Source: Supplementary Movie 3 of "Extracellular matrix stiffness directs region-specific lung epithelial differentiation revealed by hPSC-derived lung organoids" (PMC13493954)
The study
The authors turn human embryonic stem cells (line H1) into lung progenitors, embed these in GelMA hydrogels of three stiffnesses (G30, about 3 kPa; G60, about 6 kPa; G90, about 11 kPa), differentiate them into airway or alveolar organoids, and test how stiffness affects the epithelial cells that form.

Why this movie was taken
It is one of three matching movies, one per stiffness, used to examine cilia on living airway organoids. This one is the stiffest gel, G90. Organoids kept more than 30 days in airway medium were released from the gel with collagenase and placed in a glass-bottom dish. Single panel, greyscale bright-field, no fluorescent marker, no drug mentioned. The methods give about 130 frames per second; the printed clock runs from 0.000 to 12.569 s. Many frames in the file are repeats. Scale bar 5 µm. No label in the frames points out individual structures.

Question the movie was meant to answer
Do cilia on this organoid move, and if so where, how fast, how far and how regularly?

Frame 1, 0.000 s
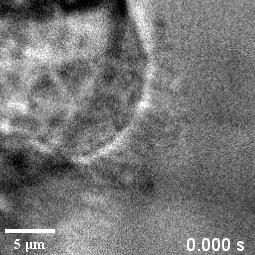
The system is the airway epithelium of a living human organoid, here differentiated in the stiffest gel and then freed from it. In human airways generally, a multiciliated cell carries a couple of hundred cilia on its apical surface, each about 6-7 µm long and a quarter of a micrometre thick. Dynein motors burn ATP to slide the microtubule doublets of the axoneme, and the resulting bends sweep mucus along, typically at around 10 strokes per second when warm. The images followed here are 24 ms apart, so each stroke would be sampled four or five times: enough to test whether cilia beat, at what rate and how evenly, but coarse for the shape of a single stroke.

In this frame the epithelium bulges into the medium as a smooth dome some 15 µm across, about the size of one or a few cells. Refraction at its margin, probably membrane and cortex, makes the bright rim, and the mottled interior is probably cytoplasm and overlapping cells. I cannot identify a brush of cilia along this rim. The faint oblique streaks inside could be cilia seen through the tissue, cell borders or folds. Organoids grown in gel often keep their apical face inward, so cilia may lie there rather than outside. One still cannot show beating; repeated movement at a fixed site would.

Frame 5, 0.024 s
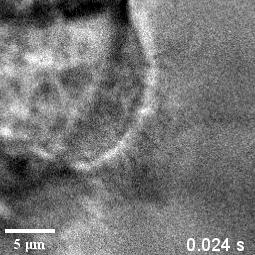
Over 24 ms the epithelium moves almost as a single body. The dome's rim, its interior mottling and the dark boundary beside it all shift together by about 0.6 µm, roughly 25 µm/s, with little change in shape. The oblique streaks inside keep their arrangement and ride along, so this step gives no sign that they sweep independently; cell borders or folds now seem likelier than active cilia.

That speed is too fast for cell crawling or cortical contraction, which typically take seconds to minutes. An organoid freed from its gel could be jolted by cilia beating elsewhere on it, but a passing current or stage vibration could do the same, and no fixed reference in view separates these. At 10 strokes per second, 24 ms is only about a quarter of a cycle, so reversal and regular return are the next test.

Just outside the dome, faint soft streaks rearrange in ways the shared shift does not fully explain. They could be out-of-focus cilia, but the evidence is weak.

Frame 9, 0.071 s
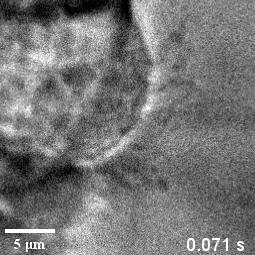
The epithelium probably carries cilia on its outer surface, since the medium beside the dome now holds faint curved dark streaks that were absent or arranged differently 47 ms earlier. One arcs outward about 4 µm from the rim, and others fan out some 6 µm below it, close to the length of an airway cilium. Beating axonemes would change shape this quickly. Their contrast is weak and defocus or drifting mucus strands could mimic them, but this strengthens the earlier hint of outside cilia and weakens my suggestion that they might lie on an inward-facing apical surface.

The cell body also reverses: interior mottling and rim shift together by about 0.2 µm, then roughly 0.5 µm back the opposite way. A steady current would not do that. Reaction to ciliary strokes fits, although vibration still could. The outside streaks rearrange more than this shared shift explains. One reversal cannot give a beat frequency.

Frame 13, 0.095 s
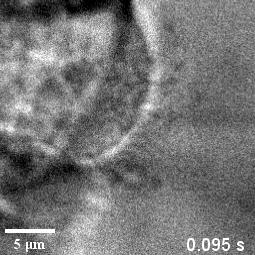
The structures outside the dome now move independently of the cell body, which favours cilia bending on the outer surface over a simple jolt of the whole organoid. The upper rim and interior mottling shift outward by only about 0.2-0.3 µm. Over the same 24 ms, a faint dark spot beside the upper rim shifts roughly 1 µm toward the cell, and another at the end of the streaks below the dome moves inward by about 0.7 µm. The curved streak that reached about 4 µm from the rim has shortened and broken up. Vibration of the whole field would carry everything together, so it cannot explain this difference.

If these spots are ciliary tips or bends, dynein-driven sliding is probably recoiling or tilting the axonemes out of focus. Mucus or debris stirred by nearby cilia could look similar. I have not yet seen a streak return to an earlier shape, so neither beat frequency nor regularity can be judged.

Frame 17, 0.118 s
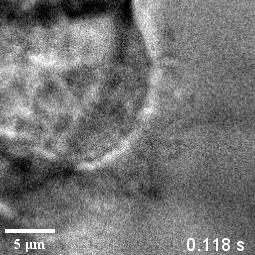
The outer-surface structures probably swing back outward here, as cilia would between one half of a stroke and the other. The dark spot at the end of the streaks below the dome, which had moved inward, now lies about 1 µm farther from the cell. The rim, interior mottling and neighbouring border move only about 0.4 µm in roughly the same direction, so the spot gains some 0.7 µm on its own. The streaks between it and the rim fade and spread, as axonemes would if dynein-driven bending carried them out of focus.

This reversal favours tethered, beating cilia over debris swept along by steady flow, although a mucus strand pulled back and forth by nearby cilia would look similar. The body's roughly 17 µm/s shift keeps its interior pattern intact, so it still fits passive rocking. Because the spot could be a different cilium coming into focus, this is not yet a measured cycle or evidence of regularity.

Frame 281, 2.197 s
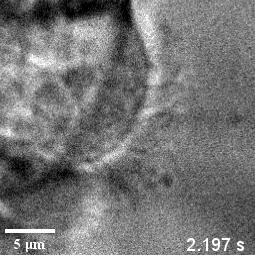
The epithelium is still beating about two seconds later, and whole cycles can now be followed, so tethered, motile cilia on its outer surface become the best reading. The dark spot below the dome, probably a ciliary tip or bend, swings nearly 2 µm away from the cell body within roughly 50 ms, then returns over about 70 ms. Counted since 0.118 s, the tuft around this spot makes about 16 strokes, 7.9 per second, while the cilia along the dome's flank and upper shoulder make nearly 19, about 9 per second. The two groups therefore beat at different rates. This cycle's unequal halves are not typical: outward and inward legs of the tuft average about 61 and 65 ms, so power and recovery strokes cannot be told apart.

A shaft-like streak reaching about 3.5 µm from the rim vanishes mid-cycle and reappears at the same place, as expected of axonemes anchored there and bent by dynein. The cell body rocks by about 0.7 µm here, its outline and interior unchanged. Its movement mixes two rhythms, near 7.9 and 9.8 per second, so it does not simply follow the tuft; passive recoil from several groups of cilia is plausible but not shown.

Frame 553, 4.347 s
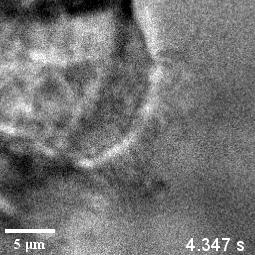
The outer-surface cilia keep beating without a pause, still in two groups with separate rates. Since 2.197 s the tuft below the dome completes about 16.6 strokes, 7.7 per second, and the cilia on the flank and upper shoulder about 18.5, 8.6 per second. The second group thus gains about two full strokes on the first. In this cycle the dark spot below the dome again goes outward by about 2 µm in some 50 ms and returns over about 70 ms, but over the interval the two legs average 64 and 63 ms, so the asymmetry is not a steady feature of the stroke.

Fine streaks 4-5 µm long fan from the dome's flank, then blur. A short dark shaft on its upper shoulder reappears at the same phase one cycle later. Both fit many anchored axonemes bent by dynein better than loose mucus, and flank and shoulder cilia hold a fairly stable phase relation, so they are probably coupled through the fluid or belong to the same or adjoining cells.

The cell body now rocks by about 1 µm, so roughly half the spot's travel is shared rather than ciliary. Its interior borders stay intact, consistent with passive movement.

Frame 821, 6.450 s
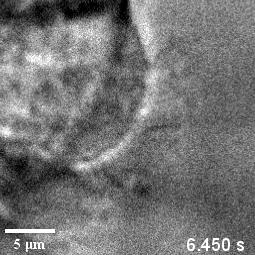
The cilia keep beating with no sign of slowing, and one is now seen most clearly so far: a thin dark shaft about 3.5 µm long stands out from the dome's lower flank, with its base at the rim. An axoneme lying briefly in the focal plane would look like this. The visible length falls short of a typical airway cilium, probably because the rest is out of focus.

A flank shaft stands out, blurs and re-forms at intervals of about 95 and 118 ms, and the upper-shoulder cilia lean along the rim when it does. These neighbours share a rhythm: since 4.347 s they make about 18 strokes, 8.6 per second. The tuft below the dome makes only about 16, 7.7 per second, so it runs on its own clock and keeps slipping out of step with them. Its spot again travels up to about 2 µm, with outward and inward legs of similar length (about 66 and 59 ms on average), which leaves power and recovery strokes unidentified.

The body still rocks by about 0.7 µm with its borders intact, mainly near 7.5 and 9.5 per second. Passive recoil remains likely, although the visible cilia alone do not account for the faster component.

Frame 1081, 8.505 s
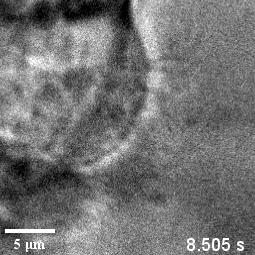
The cilia are still beating after 8.5 s, so this organoid's ATP supply and dynein activity show no sign of running down. Since 6.450 s the tuft below the dome makes about 15.7 strokes, 7.6 per second, and the flank and shoulder cilia about 17.6, still 8.6 per second. The spot below the dome travels up to about 1.5 µm in the cycle that follows this frame, moving toward the cell over about 50 ms and back out over the next 50-70 ms. Neither leg is clearly the faster, so no power stroke can be assigned.

The upper-shoulder shafts stand straight out near the start of this cycle, and the flank shafts are clearest about 50-70 ms later, roughly half a stroke. Because these cilia share a rate, the lag is a real phase difference or a difference in when each site passes through focus; a metachronal wave, as in other airway epithelia, is one explanation but no travelling wave is resolved. The tuft below has a different rate, so its phase relative to the shafts drifts continually.

The body rocks by about 1.2 µm in this cycle, among the larger swings so far, with its borders intact. The tuft's movement must be read after subtracting that shared motion.

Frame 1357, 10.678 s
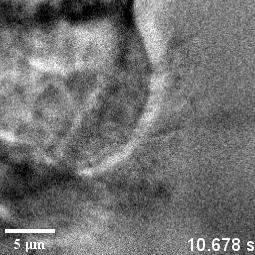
The outer-surface cilia are still beating after 10.7 s and their reach has not clearly changed, so dynein is still being supplied with enough ATP. Since 8.505 s the tuft below the dome makes about 16 strokes, 7.5 per second, and the flank and shoulder cilia about 18.5, 8.5 per second. The spot in the tuft again moves by about 2 µm, outward and inward in about 47 ms each; across the interval its legs average about 61 and 66 ms. The stroke therefore shows no reliable fast half.

The upper-shoulder shafts stand straight out, and about 70 ms later a roughly 3 µm shaft stands out from the lower flank. Each recurs after about 118 ms, so this order repeats. While the shoulder cilia point outward, a dark flank streak lies close against the rim, and when the flank shaft stands out the shoulder cilia lean along the surface. These cilia therefore beat at one rate but about half a stroke apart, whereas the tuft below drifts through every phase relative to them. A fixed lag would suit neighbouring cilia coordinated through the fluid, but two sites cannot establish a metachronal wave.

The body rocks by about 0.7 µm with its borders intact, mixing rhythms near 7.5 and 9.4 per second.

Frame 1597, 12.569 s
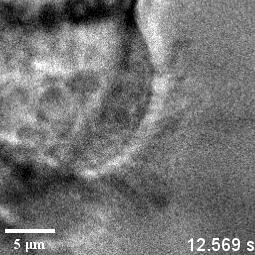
The outer-surface cilia are still beating when the recording ends, and the dark spot below the dome now looks like the distal end of an anchored shaft or bundle. A streak runs about 6 µm from the rim to the spot, close to a full airway cilium, then blurs and re-forms after about 118 ms. The spot moves about 2 µm, outward in roughly 50 ms and inward over about 70 ms, tracing a loop rather than a line. Earlier strokes did not keep that bias, so it does not identify the power stroke.

On the flank, a dark streak stands away from the cell, lies against the rim some 47 ms later, then stands out again. Dynein-driven bending would do this; the surface-hugging phase may be recovery, though different cilia could be entering focus. Upper-shoulder shafts are clearest during that phase, the same half-stroke lag as two seconds earlier.

Since 10.678 s the tuft makes about 14 strokes, 7.5 per second, and the flank and shoulder cilia 16, 8.5 per second. Beating is sustained and even in both groups, and they remain at different rates. The body rocks by about 0.7-1 µm and returns. One organoid cannot show a stiffness effect.

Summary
This airway epithelium very probably carries motile cilia on its outer surface. Axonemes anchored at the rim would be bent by ATP-driven dynein. From 0.024 to 0.118 s, structures outside the dome moved relative to the cell body, which simple vibration cannot explain. Whole cycles were followed at 2.197 s and in bouts near 4.3, 6.5, 8.5, 10.7 and 12.6 s, and strokes can be counted through all 12.6 s without a pause. Shafts of about 3.5 µm, and one streak of 6 µm at the end, appeared, blurred and re-formed at fixed sites.

The main finding is that the cilia fall into two groups with separate rates. The tuft below the dome makes about 96 strokes at 7.6 Hz. The cilia along the flank and upper shoulder make about 109 at 8.6 Hz, gaining roughly one stroke per second. Flank and shoulder stay fairly well in step with each other, about half a stroke apart. The cell body rocks with its borders intact, drifting by just under 1 µm overall.

The images followed are 24 ms apart, about 42 per second, so each stroke is sampled about five times.

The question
Largely answered. Cilia move below the dome (2.197 and 12.569 s), on the lower flank (6.450 s) and on the upper shoulder (10.678 s with its neighbours). Rates are 7.6 and 8.6 Hz, either side of the group mean of 8.34 Hz the authors report for this gel. A faster, aliased rate cannot be strictly excluded but is unlikely. The likely ciliary tip travels about 1.5-2 µm, of which 0.5-1 µm can be shared with the body, so the full stroke amplitude is unknown. Beating is regular: periods are 131 ± 6 ms and 116 ± 7 ms. Even that spread is an upper limit, because both groups speed up and slow down together, keeping their ratio within about 1%; uneven image timing or a shared influence such as temperature could do this. Outward and inward legs of the tuft both average about 65 ms, so power and recovery strokes cannot be assigned. One organoid says nothing about stiffness.

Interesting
1. Two groups of cilia a few micrometres apart beat at different steady rates, so their relative phase slips continually. They probably belong to different cells, but borders between them are not resolved. In zebrafish nose, ciliary rates likewise form stable local patches that match single cells and limit synchrony (PMC9940908). The two rates are firm; the link to cell borders is a guess. Labelling membranes and imaging the same cilia fast would test it.

2. The cell body rocks mainly near 7.6 and 9.5 Hz, with little at 8.6 Hz, and these two rhythms interfere to make its amplitude wax and wane about twice a second. It is not stably in phase with the visible tuft, so recoil from these cilia alone does not explain it; cilia out of view, or interaction between groups, could contribute. In the matching soft-gel movie the body jitters only about 0.04 µm (root mean square) against 0.27 µm here, which argues against general stage vibration. Elsewhere, cilia can spin whole airway spheroids (PMC5364668). Track body, cilia and a dish-fixed bead together, then inhibit dynein: recoil should stop.

3. Cilia apparently face the medium, although gel-grown organoids often keep their apical side inward. Nasal organoids turn apical-out as their gel degrades (PMC10762242), so polarity may have reversed here, or release may have opened the lumen. I am fairly sure of the outward position and unsure of the cause. Staining acetylated tubulin, ZO-1 and a basal integrin before and after collagenase would test this.

